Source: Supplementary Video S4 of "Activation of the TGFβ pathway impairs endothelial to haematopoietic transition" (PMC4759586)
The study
The authors differentiate mouse embryonic stem cells in culture to study the endothelial to haematopoietic transition (EHT), the process in which blood progenitors arise from endothelial cells. They switch TGFβ signalling on or off and test what this does.

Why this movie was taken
It is the inhibitor condition of a set with plain medium, DMSO (vehicle) and TGFβ2. Sorted pre-haematopoietic progenitor cells (VE-Cad+CD41+) were re-plated on gelatin in haemogenic endothelium medium with SB431542 (10 µM; spelled SB432542 in the movie legend), which inhibits the TGFβ receptor TGFBR1. The ES line is probably Runx1+/hCD4, but this is not stated for the movie. Single panel, phase contrast, no fluorescent marker. Cell shape (flat and adherent, or round) and the number of round cells are the read-outs. One image every 15 min; the legend says 64 h, but 241 frames at that interval span about 60 h. No printed clock. Scale bar 200 µm.

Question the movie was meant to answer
How do the shape and number of the cells change over time when TGFBR1 is inhibited?

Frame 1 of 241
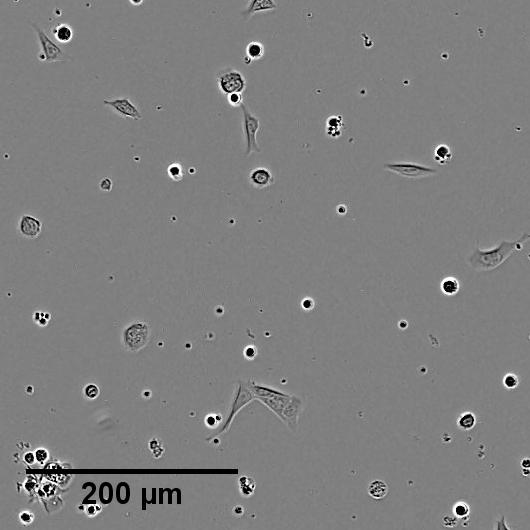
These sorted VE-Cad+CD41+ progenitors sit partway through the EHT: they still carry the endothelial adhesion protein VE-cadherin but have already gained CD41, an early blood marker. From other work, such cells normally complete the transition by losing endothelial adhesion and spreading, under Runx1 and its targets Gfi1 and Gfi1b, and rounding into blood progenitors that divide and detach easily. TGFβ acts through TGFBR1, a receptor kinase that phosphorylates Smad2/3, and it can sustain adhesive, contractile and mesenchymal gene programmes. SB431542 blocks that kinase (and the related ALK4 and ALK7), so the movie asks whether cells released from this signal round up and multiply more readily.

At the start the population is sparse and mixed. Some cells have already spread on the gelatin as thin spindles or polygons about 50 µm long, and one small group keeps side-by-side contacts, as endothelial cells do. Others are rounded, some broad and granular and probably only partly attached, others compact and refractile. Roundness alone does not yet mean blood fate, since freshly plated cells may simply not have spread. Several beaded, fragmented cells and scattered small bodies suggest death, probably from sorting and re-plating. Nothing here can yet be credited to the inhibitor.

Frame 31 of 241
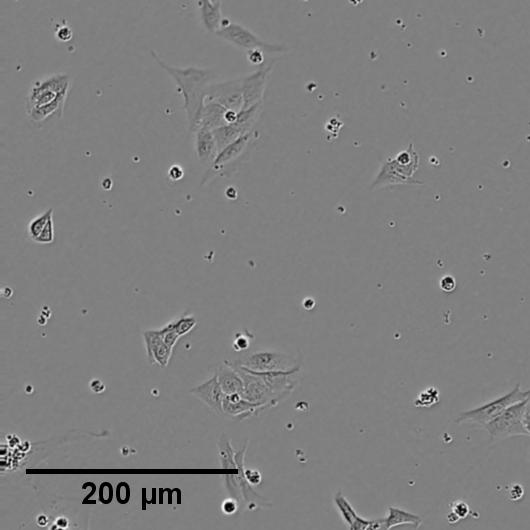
Over these 7.5 hours the surviving progenitors mostly attach, spread and build endothelial-like colonies, so the population as a whole moves toward flat rather than round. The upper cells gather into a loose group within the first hour or so, and by now about seven thin cells lie edge to edge. The lower group also persists and enlarges while its members keep changing places. Such contacts fit retained VE-cadherin adhesion, though no marker shows it here.

Colonies grow by both migration and division. Below the upper group, a granular cell becomes round and refractile at 2.5 h, has cleaved in two 15 minutes later, and its daughters flatten and join the sheet within the next half hour. This rounding is mitotic, not EHT. A second isolated granular cell turns angular, then partly refractile, and is now a chain of three or four small cells, probably by the same route. Both support the earlier reading that such cells were only partly attached.

Many compact round cells stay put and turn shrunken or beaded, so they are probably dying rather than emerging as blood. No clear EHT rounding is visible yet. Cells have also spread flat by this time in the plain-medium, DMSO and TGFβ2 movies, so the spreading is not due to TGFBR1 inhibition.

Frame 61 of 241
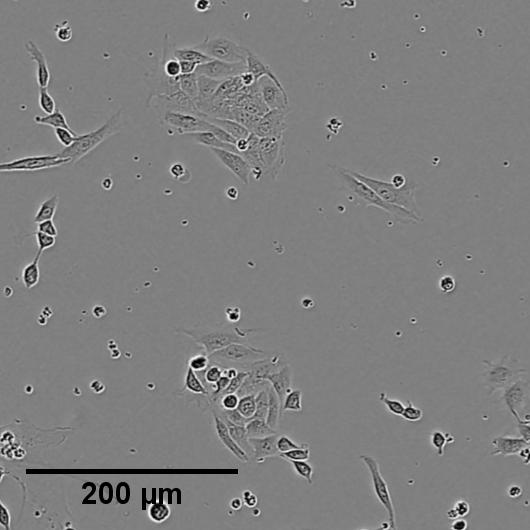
The progenitors are now multiplying, and the population is starting to split into two behaviours. Flat cells still hold together as endothelial-like sheets, and both main colonies have grown to roughly twenty cells or more. Division drives much of this: at the lower colony's tip a cell rounds, cleaves at about 13.25 h, and its daughters spread again within 15 minutes, while an isolated pair at the left rounds up and becomes a linked group of four within about 1.5 hours. Recruitment adds to it, as cells from the small neighbouring group attach to the lower colony's left edge.

The first EHT-like rounding probably starts from these newcomers, which stay dark and poorly spread. From about 11.5 h one of them becomes compact and refractile, then cleaves at about 13.25 h. Its daughters do not flatten like the others: one stays round to the end of the interval, and the other is a short spindle that probably rounds about an hour later. Roundness lasting this long exceeds the mitotic rounding seen beside it. Small cells elsewhere form loose, shifting chains, which suggests weaker adhesion and high motility.

The old round bodies mostly remain fixed, which supports death rather than emergence. The DMSO field holds at least as many round cells at this time, so TGFBR1 inhibition has not visibly raised their number yet.

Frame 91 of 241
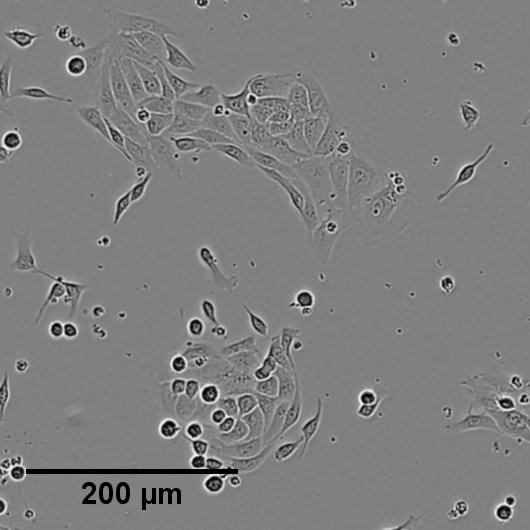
The two colonies now diverge: the upper one expands as an endothelial-like sheet, while the lower one has begun to produce round cells. The motile chain of cells at the left joins the upper colony about halfway through, and the sheet then reaches the isolated flat pair on its other side. It grows by merging as well as probable division, and its cells stay mostly flat and edge to edge.

Around the lower colony, compact refractile cells rise from about three or four to roughly a dozen, mostly late and at the margin. One inside the colony can be followed as a round cell for nearly six hours, far longer than mitotic rounding lasts here, which strengthens the EHT reading. It then shows two refractile bodies for about half an hour before a single round body is seen again, so division and blebbing cannot be told apart. Mitosis does add to the round count: two cells within the sheet round up and cleave into pairs at about 22.25 h.

Both behaviours occur under the same inhibitor, so TGFBR1 blockade does not impose one fate at once; the cells probably differ in how far they had progressed.

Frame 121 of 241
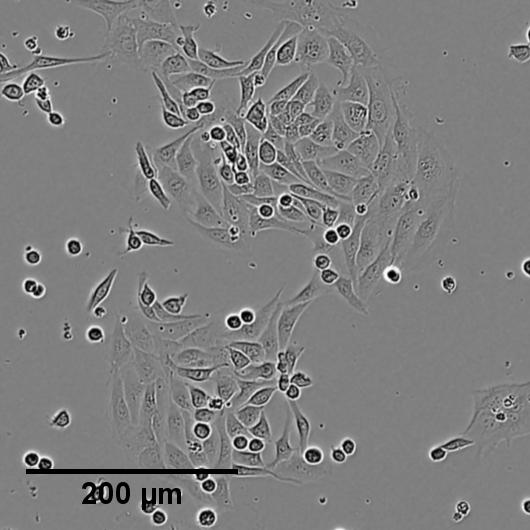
The two colonies now behave alike: each keeps growing as an endothelial-like sheet while producing compact round cells, so their earlier divergence was more a difference in timing than in fate. Spindle cells from both sides meet early in the interval and link them. The lower colony's outer cells spread very thin and line up side by side, consistent with strong substrate adhesion persisting under TGFBR1 inhibition.

In the upper sheet, small refractile cells accumulate in its interior and later along its lower edge. Such local clusters would fit EHT, or repeated division of a few progenitors. Many free round cells shift position and several sit in pairs, so proliferation probably adds to their number.

Rounding also leads to death: within the lower colony, a cluster of round cells darkens, blebs and breaks into debris, probably by apoptosis. The first to fragment, at about 24 h, is probably the central cell that had already stayed round for hours, so even lasting roundness does not prove a viable blood progenitor. The lower colony therefore gains no lasting crowd of round cells, and a simple count of them mixes emergence, division and death.

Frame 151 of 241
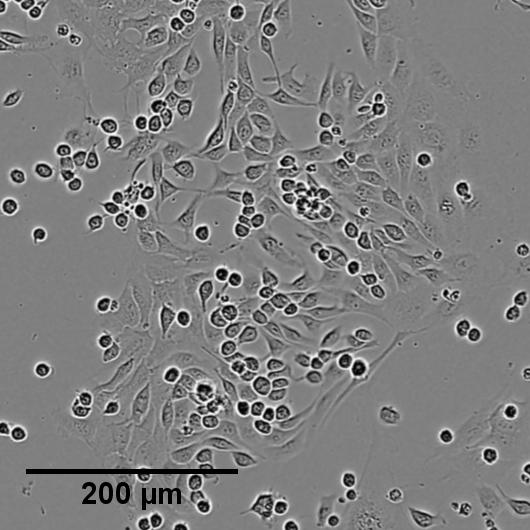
The population now shifts clearly toward rounding: compact refractile cells increase to roughly twice their earlier number or more, while flat cells remain as an endothelial-like base. Spindle cells extend into the gap from both sides, mostly in the second half of the interval, so the two colonies become nearly one. Round cells then gather over and among them.

Many round cells lie in pairs, fours or short chains, which fits division of already rounded progenitors as well as new EHT. Their persistence as groups argues against mitotic rounding alone, though CD41 or CD45 would be needed to confirm blood identity. The lower colony now holds a lasting crowd, so the earlier loss there was temporary.

The cluster inside the upper sheet enlarges throughout, but now includes bright fragments, so weakly attached cells and apoptosis probably coexist. The outermost cells stay very thin and spread: TGFBR1 inhibition is compatible with rounding but does not convert every cell.

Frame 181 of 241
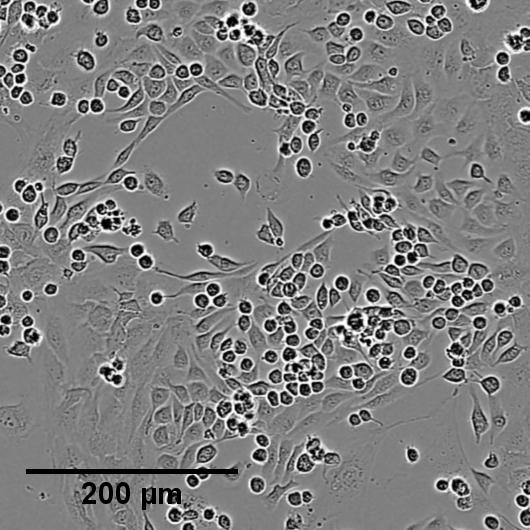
The endothelial-like base pulls apart at its centre while rounding accelerates in the lower colony. Spindle cells first stretch and align across the junction between the colonies. From about a third of the way in they thin to strands and separate, leaving a cell-poor gap with a few small, isolated cells. The near-fusion in my last note was therefore partly temporary, although flat cells still link the colonies on the right. Contractile tension with weakening adhesion probably opened the gap, helped by cells migrating away; mass death there is less likely, as little debris remains.

Below the gap, many elongated cells give way in the second half to crowded short or round cells, and round cells approach double across the field. This sheet-wide change fits EHT better than scattered mitotic rounding, but pairs and packed groups suggest division too. Bright, fragmented clusters show continuing death. Thin, spread cells persist at the margins, so rounding under TGFBR1 inhibition remains selective.

A different cell type may also be appearing: in the sparse area right of the lower colony, a thin, granular cell shows radiating, finger-like processes at about 40.5 h, absent 15 minutes before, and flattens over the next hour. It could be macrophage-like or a spread stromal cell; nothing marks it.

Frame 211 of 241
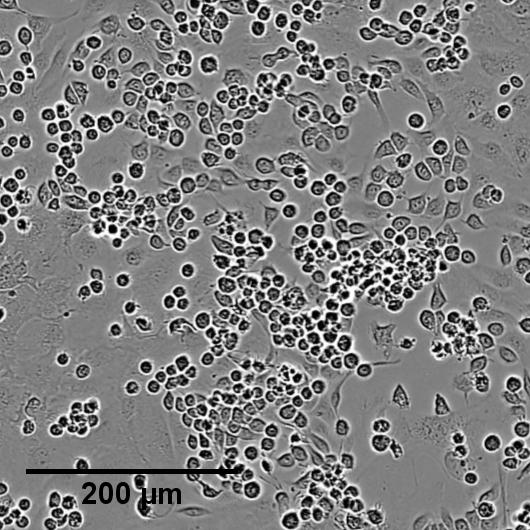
Rounding now spreads through both colonies, and loosely attached round cells increasingly cover and partly replace the endothelial-like base. The upper sheet stays largely flat and edge to edge for the first half, then breaks into short, compact cells with open spaces between them. Because neighbours change across the sheet over a few hours and stay compact, loss of junctions and spreading through EHT explains this better than mitosis.

The central gap proves temporary: spindle cells cross it around mid-interval, and round and short cells then fill it. The lower colony loses most of its elongated margin cells as its round cells pack into large, shifting clusters. Round cells rise by roughly 70%, though crowding makes this a minimum; many pairs and fours suggest that division of rounded progenitors adds to emergence.

Bright, fragmented bodies within the clusters indicate continuing apoptosis. Very thin, spread cells persist at the sides, probably a non-haemogenic or more mesenchymal subset. At this time the inhibitor field holds about 1.4–2 times as many round cells as the DMSO field and at least about three times as many as plain medium, while the TGFβ2 field is almost entirely flat. One field per condition suggests, but does not prove, that blocking TGFBR1 favours the shift.

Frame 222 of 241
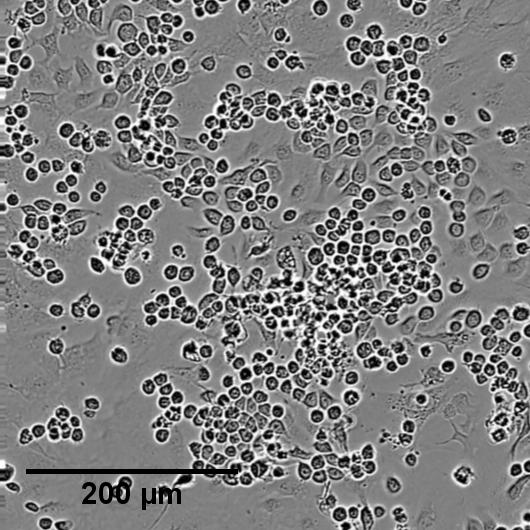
Round progenitors mainly gather and rearrange over these 2.75 hours; their number rises by only about a tenth, and crowding hides modest gains. In the lower colony, separate clusters close the spaces between them within the first hour or so and become one broad mass that keeps changing outline. Such rapid exchange of position fits motile, weakly attached blood-like cells, although passive drift of loose cells could contribute.

The flat base is not exhausted. Within the lower colony, a patch of short, polygonal cells stays edge to edge beneath and beside the round ones, and similar cells persist in the upper sheet. These probably retain junctions and may still supply EHT, though no single cell could be followed through.

Bright, fragmented bodies become more conspicuous within the central mass late on, suggesting that apoptosis partly offsets emergence and division. A few very thin, spread cells also persist at the sides under TGFBR1 inhibition.

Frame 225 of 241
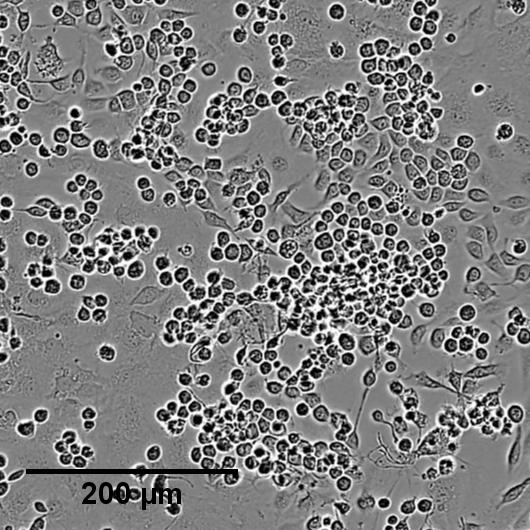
Loose round progenitors keep regrouping over these 45 minutes, without a clear rise in number, while adherent cells remodel quickly around them. The central mass tightens and draws away from its lower edge, leaving a small cell-poor space, and small groups on the left gather into one cluster. Moves this fast fit weak adhesion and motility, perhaps with drift, rather than new EHT. In the lower colony, round cells now obscure much of the polygonal patch; whether those cells rounded up or were covered cannot be told.

Adherence is still dynamic under TGFBR1 inhibition. Beside the central mass, a cell appears to spread a broad, thin, folded sheet about 50 µm across, mostly in the first 15 minutes and again in the last, although departing round cells may have uncovered part of it. Nearby, a spindle cell draws out a long, thin process, probably during migration. Fragments at the mass's lower margin become less conspicuous, through dispersal or possibly engulfment, so death debris is not simply accumulating there.

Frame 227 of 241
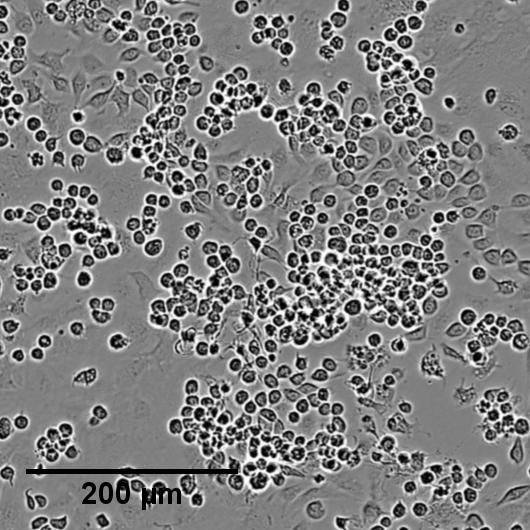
Adherent cells around the central mass mostly lose their extensions over these 30 minutes, while round progenitors keep regrouping without a detectable rise in number. The broad, folded sheet shrinks and wrinkles in the first 15 minutes and is reduced to thin strands by the end. The spreading I described last time was therefore short-lived, unless round cells partly cover what remains. The spindle cell's long process is already gone at the halfway point, and nearby spindle cells also disappear from their places. Fast actomyosin retraction or detachment would fit this better than a gradual change of fate; neither shows that these cells completed EHT.

The mass first loosens at its lower edge, then packs tightly again, and left-hand clusters merge, consistent with weak adhesion, motility or drift. Granular, ragged bodies become conspicuous beside and below the mass. They may be dying cells or macrophage-like cells holding debris, which phase contrast cannot separate. Short, polygonal cells persist between the round groups, so rounding under TGFBR1 inhibition remains incomplete.

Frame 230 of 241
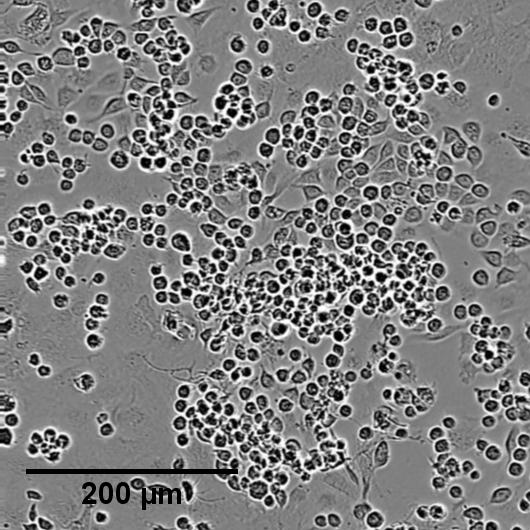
Round progenitors close the space between the left-hand group and the central mass, so that by the end they form one almost continuous band. Their number rises by at most about a tenth, close to the scatter between frames. Neighbours change at nearly every 15-minute step, too fast for new EHT or division to be the main cause of the regrouping; weak adhesion with motility, plus some drift, still fits best.

Adherent cells put out extensions again. Thin, branching processes lengthen beside the lower colony in the second half, reaching about 80 µm, and an elongated cell with a long tail appears near its lower right edge by the end. The retraction in my last note was therefore probably part of a protrusion cycle, not lasting loss of adhesion.

Granular, ragged bodies do not stay put: they appear at the mass's margin, then among the cells below it. Such shifts, if by the same cells, favour motile, macrophage-like cells over fixed corpses, though drifting debris remains possible. Polygonal cells persist edge to edge in the upper sheet, so rounding under TGFBR1 inhibition is still incomplete.

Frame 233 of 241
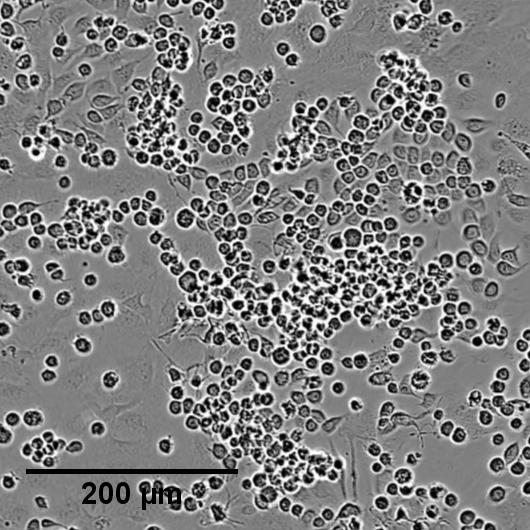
Round progenitors regroup into tighter clusters over these 45 minutes without a detectable rise in number. In the upper colony, loose groups pack into several discrete clumps, while short, polygonal cells stay edge to edge between them, so the endothelial-like base persists. A gap opens below the central mass within 15 minutes and round cells bridge it again by the end. The left-hand link thins to a chain, so the near-continuous band in my last note was temporary. Weak adhesion with motility or drift still explains this better than new EHT.

The granular bodies near the lower colony now look more alive: as they change position, some appear rounded and vacuolated, and another draws out a branched tail. This strengthens the macrophage-like reading, though identities between frames are uncertain. A spiky cell farther down likewise extends radiating processes.

Spindle cells remodel too: one loses its broad body from view within 30 minutes, leaving thin strands beside the colony, probably through thinning, migration or detachment.

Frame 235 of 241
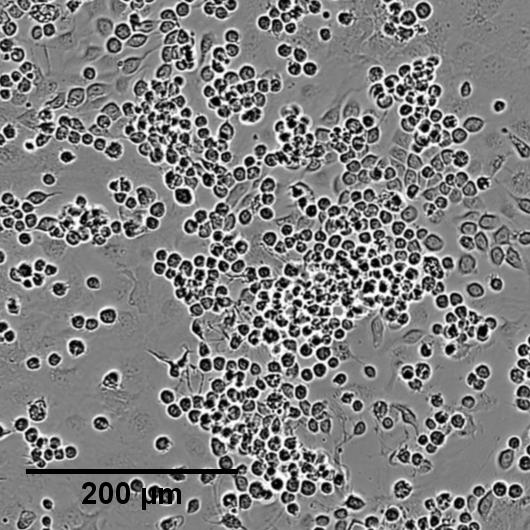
Round progenitors loosen and exchange partners over these 30 minutes, with no detectable rise in number. The left-hand group joins the colonies by a nearly continuous chain at the midpoint, then separates again, and a cell-poor space crossed by thin strands opens at the central mass's left side. Links that form and break within 15 minutes fit weak adhesion with motility or drift, not new EHT. A large round cell, nearly 20 µm across, stays in the upper mass at first and then cannot be identified; it may have been preparing to divide, but no cleavage is visible.

Adherent cells keep remodelling. At the lower colony's left margin, a dark cell trails a wavy process of roughly 60 µm that has mostly gone by the end, while a nearby cell becomes branched. Smooth, elongated cells appear below the mass, either migrating out or uncovered. Polygonal cells persist in the upper sheet, so flat and round states still coexist under TGFBR1 inhibition.

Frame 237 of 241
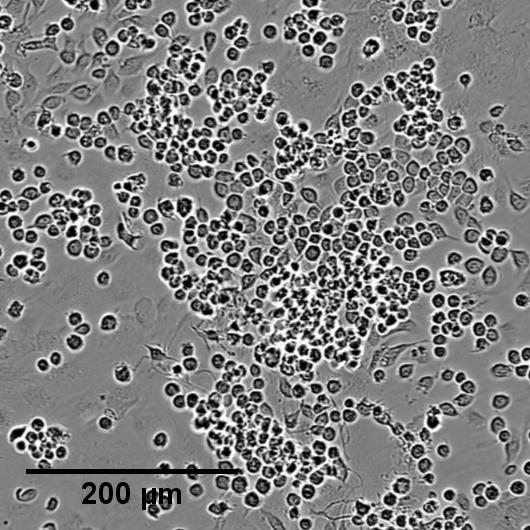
Granular cells in the sparse area left of the colonies now behave as living cells. One isolated cell is compact and ragged at first, spreads broadly within 15 minutes and is round again by the end. A second probably moves into a nearby cluster of round cells. Fixed corpses would not cycle like this, so the macrophage-like reading strengthens, although fate remains unproven without a marker.

Round progenitors keep regrouping with no detectable rise in number. Their bridge from the central mass to the round cells below persists at the midpoint, then thins as the mass packs along its lower edge, again fitting weak adhesion and motility or drift.

Beside that edge, a broad, streaked cell about 45 µm long becomes visible, either newly spread or uncovered. Farther down, small cells line up as a chain around a cell-poor space, where thin processes lay 15 minutes earlier, perhaps migrating along them. Polygonal cells persist in the upper sheet, so rounding under TGFBR1 inhibition remains incomplete.

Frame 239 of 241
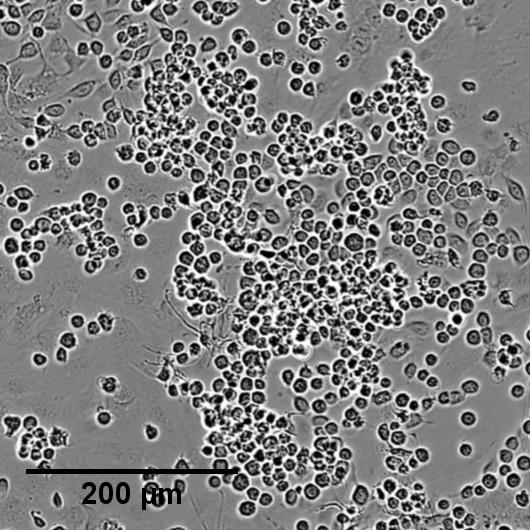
Adherent cells at the colonies' edges remodel in opposite directions over these 30 minutes, while round progenitors regroup with no detectable rise in number. At the left margin, dark cells put out fans of thin, wavy processes in the first 15 minutes. Some remain by the end, the longest about 60 µm, and could be fresh protrusions or retraction fibres left by migrating cells. Beside the central mass, the broad, streaked cell is lost from view within 15 minutes. A compact, granular oval cell now lies near its place, so it may have retracted, which alone would not show EHT.

Round cells spread below the mass at the midpoint, then leave a cell-poor pocket between two remaining bridges, consistent with weak adhesion and motility or drift. The chain farther down breaks into small groups.

A large, granular round cell apparently stays at the mass's edge throughout without dividing, so large size need not mean mitosis. Polygonal cells persist in the upper sheet, so rounding under TGFBR1 inhibition is still incomplete.

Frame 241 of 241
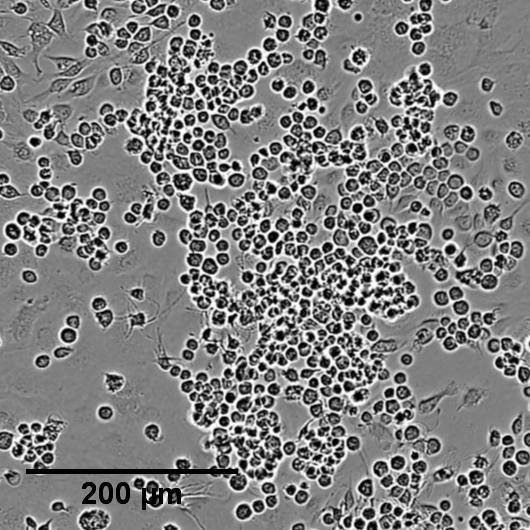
Round progenitors fill the cell-poor pocket below the central mass within 15 minutes and stay there, joining the mass to the lower groups. Spaces open elsewhere, including at the upper colony's lower edge, so over this half hour redistribution by motility or drift dominates. Over the last five hours together, however, round cells rise by about a fifth to a quarter, too slowly to stand out in one step.

Adherent cells still change shape quickly. At the left margin a dark cell probably moves out and becomes star-shaped with radiating processes, which suggests that at least some of the earlier fans were active protrusions. Right of the lower colony, two ragged cells about 25–40 µm long appear spread in the last 15 minutes. The large granular cell at the mass's edge still has not divided.

Over about 60 hours, a few mostly flat cells became a crowd of round ones, through division, probable EHT and some death. Polygonal and spindle cells remain, so rounding under TGFBR1 inhibition is extensive but incomplete. The plain-medium and DMSO fields also produce round cells, though fewer, while the TGFβ2 field stays flat, which fits TGFβ signalling holding cells in the adherent state.

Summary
In EHT, endothelial cells loosen junctions and substrate adhesion, round up and become blood progenitors that can divide. Here TGFBR1, which signals through Smad2/3, was inhibited with SB431542. Sorted VE-Cad+CD41+ cells began sparse and mixed, with visible death. By 7.5 h survivors had spread into small endothelial-like colonies, which grew by merging and by visible divisions whose daughters flattened again. The first lasting round cells came, from about 12 h, probably from a loosely spread newcomer at the lower colony's edge; it cleaved at 13.25 h and its daughters stayed round for hours. One of them probably fragmented at about 24 h. Round cells then doubled roughly every 7–10 h between 30 and 52 h, from about 65 to over 400 in the field, as flat cells gave way to short, compact ones and a temporary central gap refilled. After 55 h they regrouped every 15 minutes, fitting weak adhesion and motility or drift, and still increased by about a fifth to a quarter. Some polygonal, spindle and very thin cells remained.

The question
With TGFBR1 inhibited, the cells first flatten and multiply as sheets, then become mostly round and far more numerous. Frame 1 shows a few spread cells among round, partly dying ones; frame 121 mainly flat sheets with scattered round cells; frames 222, 233 and 241 hundreds of round cells over a reduced flat base. The descriptive question is answered clearly, although crowding makes late counts approximate and round cells include emerging, dividing and dying ones.

The control movies sharpen it. Round cells also arise in DMSO and plain medium, so rounding does not need the inhibitor, and up to about 30 h the DMSO field has at least as many. The fields diverge later: by about 60 h the inhibitor field holds roughly twice the round cells of DMSO and at least three times those of plain medium, although it did not start with more attached cells, and the DMSO field keeps a broad flat sheet. The TGFβ2 field stays flat, with few round cells beyond early debris. This fits TGFBR1 signalling restraining the later rounding or expansion, but one field per condition cannot separate more EHT from more division or survival. Other work reports that SB431542 can raise Smad2/3 phosphorylation in cultures beyond 24 h (PMC9162451), and no marker reports the pathway or blood identity here.

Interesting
Sorted progenitors, although already CD41+, build flat sheets for about a day before many round, in the controls as well. They may return to an endothelial state, or less advanced cells may outgrow the rest. The early lasting round cells came from a poorly spread chain rather than clearly from a sheet, which hints at a more advanced subset; that lineage is probable, not certain. Track single sorted cells with VE-cadherin, CD41 and a Runx1 or Gfi1 reporter.

Granular cells change shape within 15 minutes: one with finger-like processes appears at about 40.5 h, and later ones change position and cycle between ragged, spread and round. Star-shaped and ragged cells are also common late in plain medium, so they are not a product of the inhibitor. They could be early macrophages clearing apoptotic debris. I am fairly confident they are alive, less so of identity. Test with F4/80, CD11b and CSF1R staining, and uptake of labelled apoptotic cells.

A few round cells reach nearly 20 µm, conspicuous in frame 233, and one apparently stayed large without dividing during the last hour. They could be megakaryocyte-lineage cells, pre-mitotic cells or engorged phagocytes. Confidence is low. Test with DNA content, CD42b and F4/80 staining, and longer single-cell tracking.

